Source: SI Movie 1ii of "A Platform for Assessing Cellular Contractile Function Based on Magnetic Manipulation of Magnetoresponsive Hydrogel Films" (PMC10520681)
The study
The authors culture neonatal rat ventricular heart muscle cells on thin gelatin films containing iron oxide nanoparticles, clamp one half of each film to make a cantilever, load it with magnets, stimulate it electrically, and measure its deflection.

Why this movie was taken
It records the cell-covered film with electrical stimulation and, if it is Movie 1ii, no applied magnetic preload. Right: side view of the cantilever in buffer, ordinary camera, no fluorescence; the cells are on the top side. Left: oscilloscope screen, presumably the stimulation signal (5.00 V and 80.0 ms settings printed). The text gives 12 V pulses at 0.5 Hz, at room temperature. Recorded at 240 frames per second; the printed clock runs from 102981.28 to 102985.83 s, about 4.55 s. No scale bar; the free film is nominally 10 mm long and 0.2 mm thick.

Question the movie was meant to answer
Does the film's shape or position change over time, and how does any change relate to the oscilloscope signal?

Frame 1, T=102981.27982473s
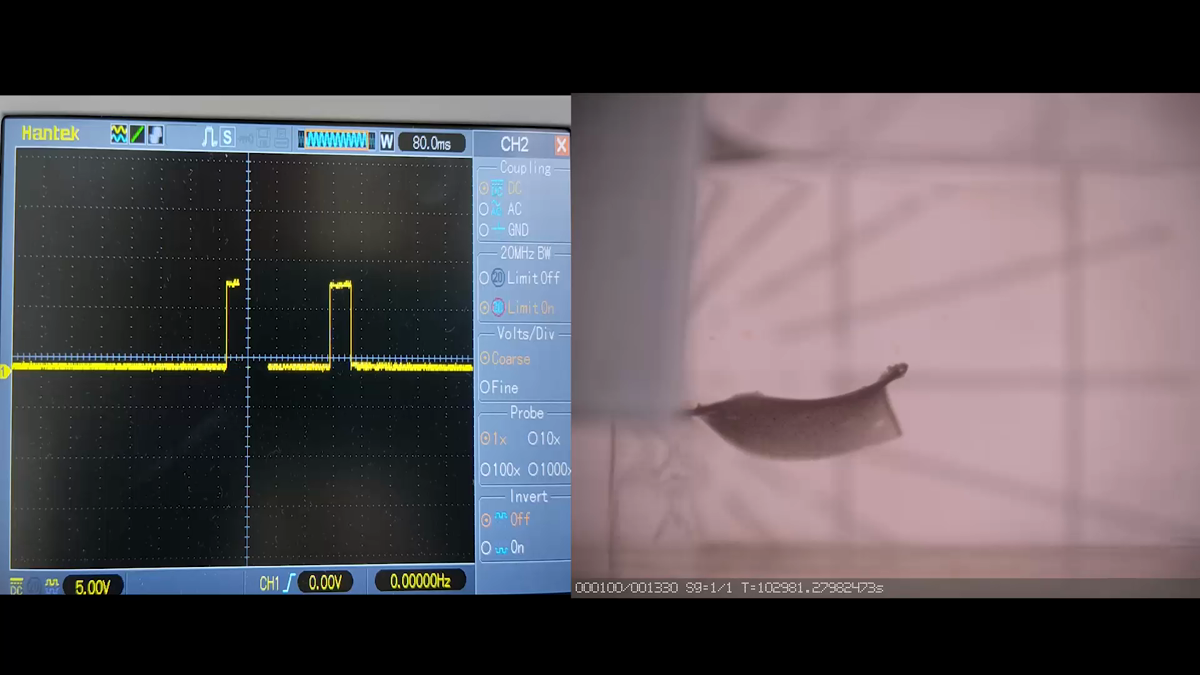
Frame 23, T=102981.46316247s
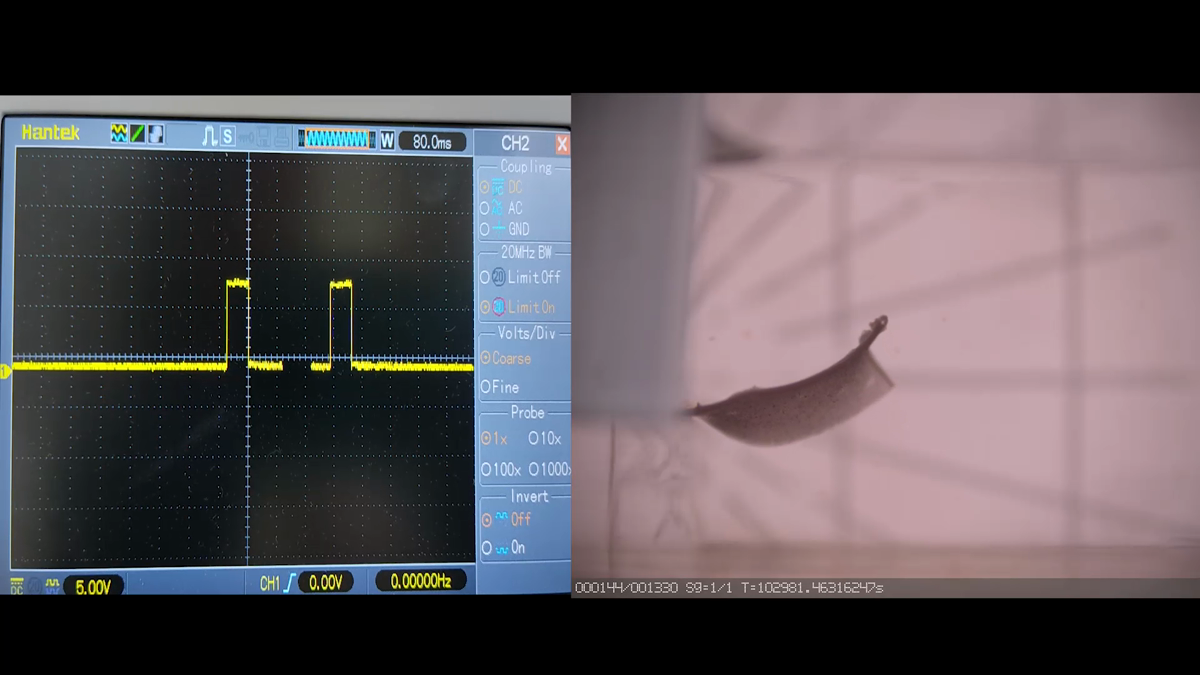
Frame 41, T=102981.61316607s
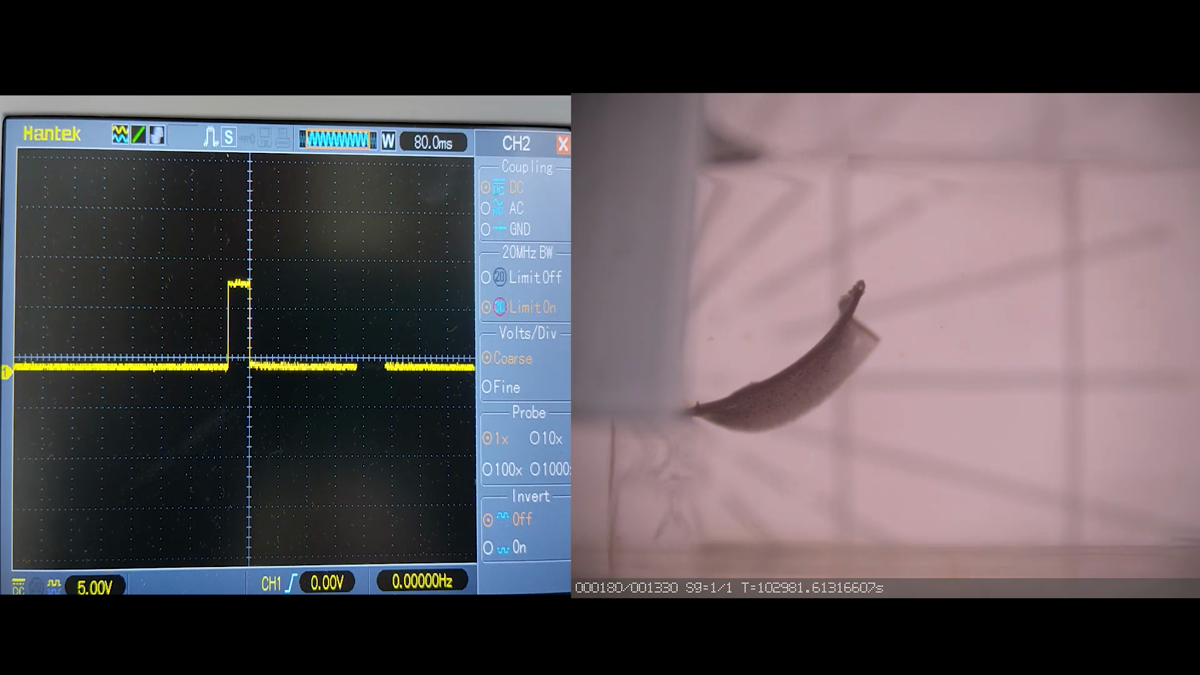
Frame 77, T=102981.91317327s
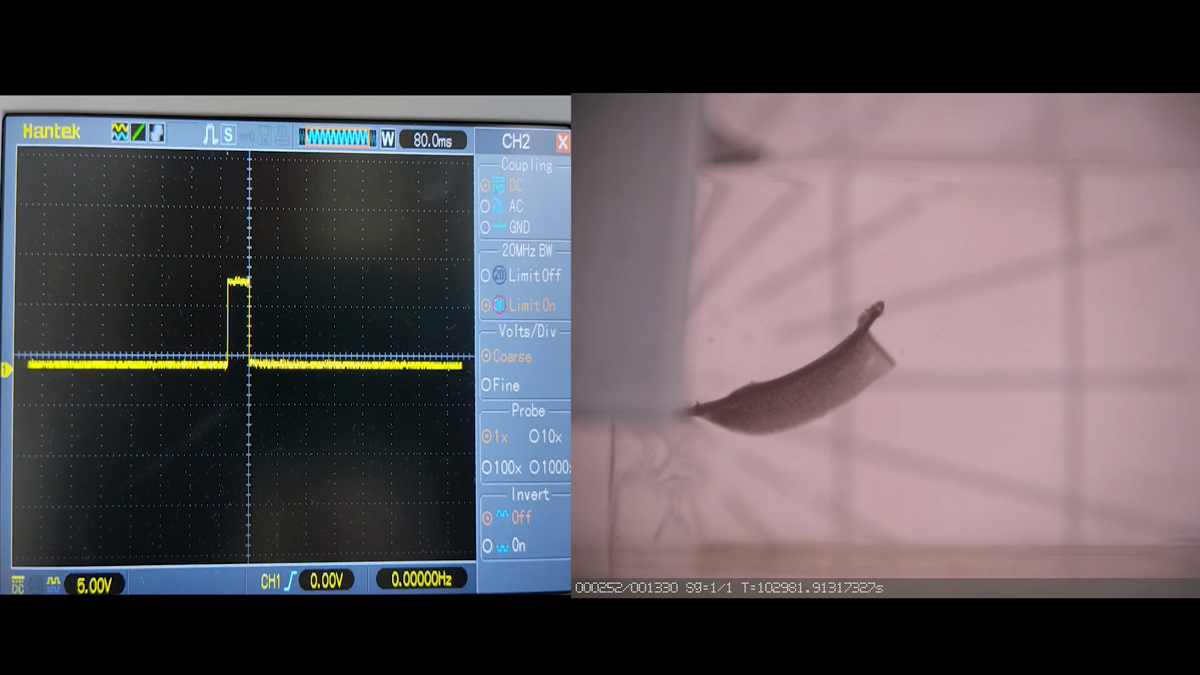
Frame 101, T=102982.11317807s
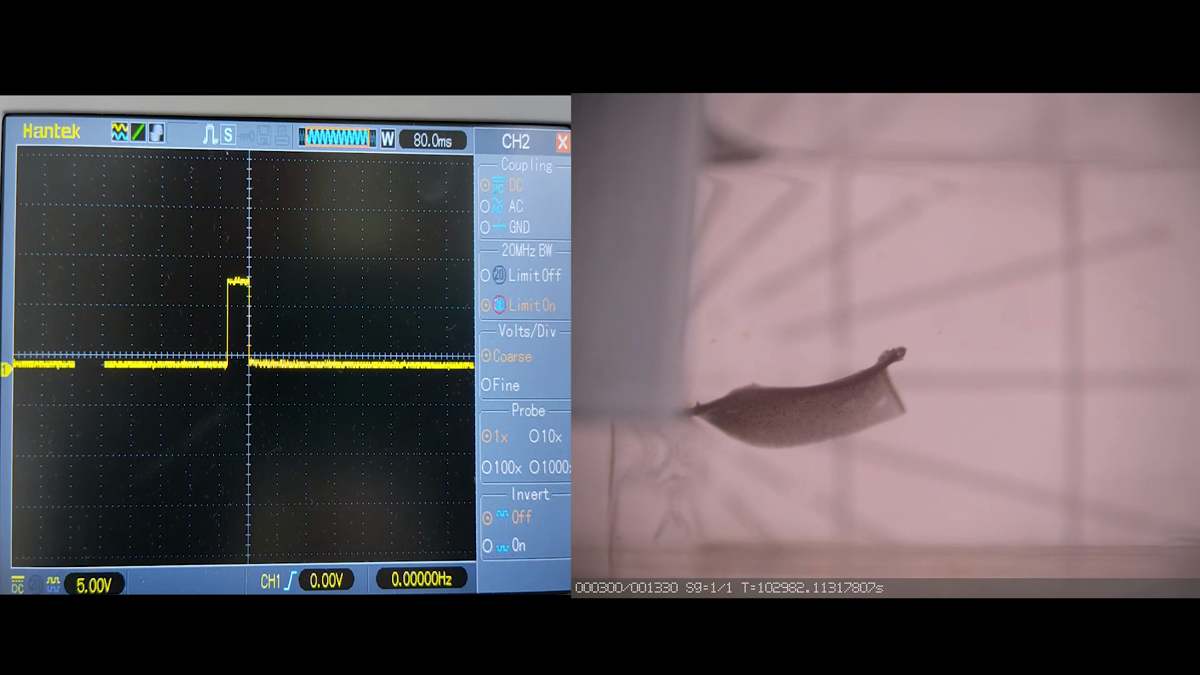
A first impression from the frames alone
The film is truly rolled or cross-curled and flattens as it bends; a fixed oblique view alone does not explain this. Frames: the straight cut edge at the free end stays roughly perpendicular to the film. It swings from steep in low postures (frames 1, 121, 359) to shallow at peaks (47, 169, 406, 529), and looks about a third shorter at peaks. The face is almost absent at the root and opens over the first third of the film. Geometry: if a flat film bends about its own width axis, its width direction is constant in space, so any fixed camera should see the end edge keep nearly the same direction and length. A rotating edge needs a width direction tipped out of the view axis, by twist, transverse curl or an oblique bending axis. The shortening needs that tip to change as well. This qualifies the earlier summary, which allowed viewing angle as a main explanation. Inference: a transversely curled strip flattens when bent lengthwise, like a tape spring. That would be passive, and would also fit the similar narrowing reported for the magnet-driven companion film. It matters because cross-curl stiffens a cantilever and makes stiffness depend on bend, so a flat-beam force calibration could be wrong.

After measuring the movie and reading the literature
Heart-cell film is warped; flattening not shown
A gel film bent by heart cells does not move like a sheet that is flat across its width, as the paper's force model assumes, but its apparent narrowing on every beat could be just the changing view of a fixed warp and does not show that the film flattens.

The first reader saw that the cut end of a heart-cell-covered gel film swings and shortens as the film beats upward, and concluded that the film is cross-curled and flattens. The observation holds; the flattening is not shown. What would decide it, an end-on view, was never recorded.

Seen: in 5 of 5 beats of one film the projected end edge goes from about 50 px to 33-34 px and turns from about 73 to 44 deg, staying roughly at right angles to the film. The face is wider at a quarter of the length than near the clamp in 548 of 548 frames.

A flat sheet bent about its own width axis would show a fixed end edge. Adding perspective, a fair worry because the camera stood close, explains half the variance. When each beat is predicted from the others it errs by 4.5-4.7 px, against about 1.4 px for a rigid, permanently tilted end viewed slightly off-axis. I conclude that the end of this film is warped: curl, twist, or both. The shading gradient fits curl, but thickness or overlap could produce it. Fig. 5E shows another film almost edge-on, so the setup does not force a broad face.

Untested: whether the warp changes during a beat. Because the rigid end already reproduces the shortening, the reader's inference that the tip must change fails. But a flattening model predicts left-out beats equally well with one of the tangents, and the rigid model also fits simulated flattening. Side evidence is mixed. The shading ratio hardly changes between postures. In the main film, little relation to curvature remains after slope is removed. In the cell-free film, however, width tracks curvature as strongly as slope in 4 of 7 strokes, which counts against slope alone; its sign, wider when more curved, also counts against narrowing by bending. Curvatures are projected and may themselves be altered by the warp. Since the cell-free film narrows in 7 of 7 strokes, active cross-wise contraction is not required; a small contribution is not excluded.

The paper draws a flat strip, models a flat rectangular beam and fits a parabola to a silhouette. It does not discuss the warp. That transverse curvature stiffens clamped sheets and is suppressed at the clamp is known for paper and aluminium (PMC4939595). What is new here is only its likely presence in these gel films. An effect on the force calibration is plausible and unmeasured.

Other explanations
1) Flat film with oblique view or perspective: R2 0 and 0.51; fails 5 of 5 left-out beats relative to the rigid warp; R2 0.12 in the magnet-plus-cells film. About 0.05. Not tested: lens or refraction distortion beyond uniform perspective. 2) Tape-spring flattening: allowed by the edge fits. In the main film the raw correlation has the expected sign (width falls with curvature) but little is left after slope (-0.22, +0.20, -0.16); the cell-free film has mainly the opposite sign. About 0.25 as a main cause. 3) Static twist or oblique bending axis instead of curl: not excluded; about 0.3 alone or mixed with curl. 4) Active cross-wise contraction: not required, since the cell-free film narrows too; a small contribution in the cell-covered film is untested. About 0.05. 5) Thickness, cell layer or doubled layer: could explain the shading, not the edge rotation.

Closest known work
PMC4939595 (opened, passages): transverse curvature stiffens clamped sheets and makes bending asymmetric; it is zero at the clamp and grows over a length set by the width. Same: clamped wide sheet and growth from the root. Different: paper and aluminium sheets, no cells or gel, no beat; stiffness was measured there, not here. Left as new: only that such a warp is visible in these three gel-film movies while the paper uses a flat beam. PMC10520681 (source, opened): same films, flat-beam model. PMC4725954 (search listing only): muscular thin films tracked by deflection; no claim about curl made. PMC5368972 (search listing only): programmed twist and anticlastic bending in polymer films.

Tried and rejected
Constant edge (R2 0), perspective (0.51), constant normal tilt without view offset (0.50-0.56). My earlier argument that the cell-free film narrows with slope and not with curvature was too strong: per stroke, curvature does as well as slope in 4 of 7. Integrated optical density was not conserved (red 32.8 low vs 28.4 peak at 50%, 29.3 vs 25.5 at 65%), so absolute tilts are not claimed. First corner trackers for the two other films failed and are not used; the redone one still cuts part of the lower contour at high posture in the magnet-plus-cells film, where rigid and flattening fits tie (R2 0.90).

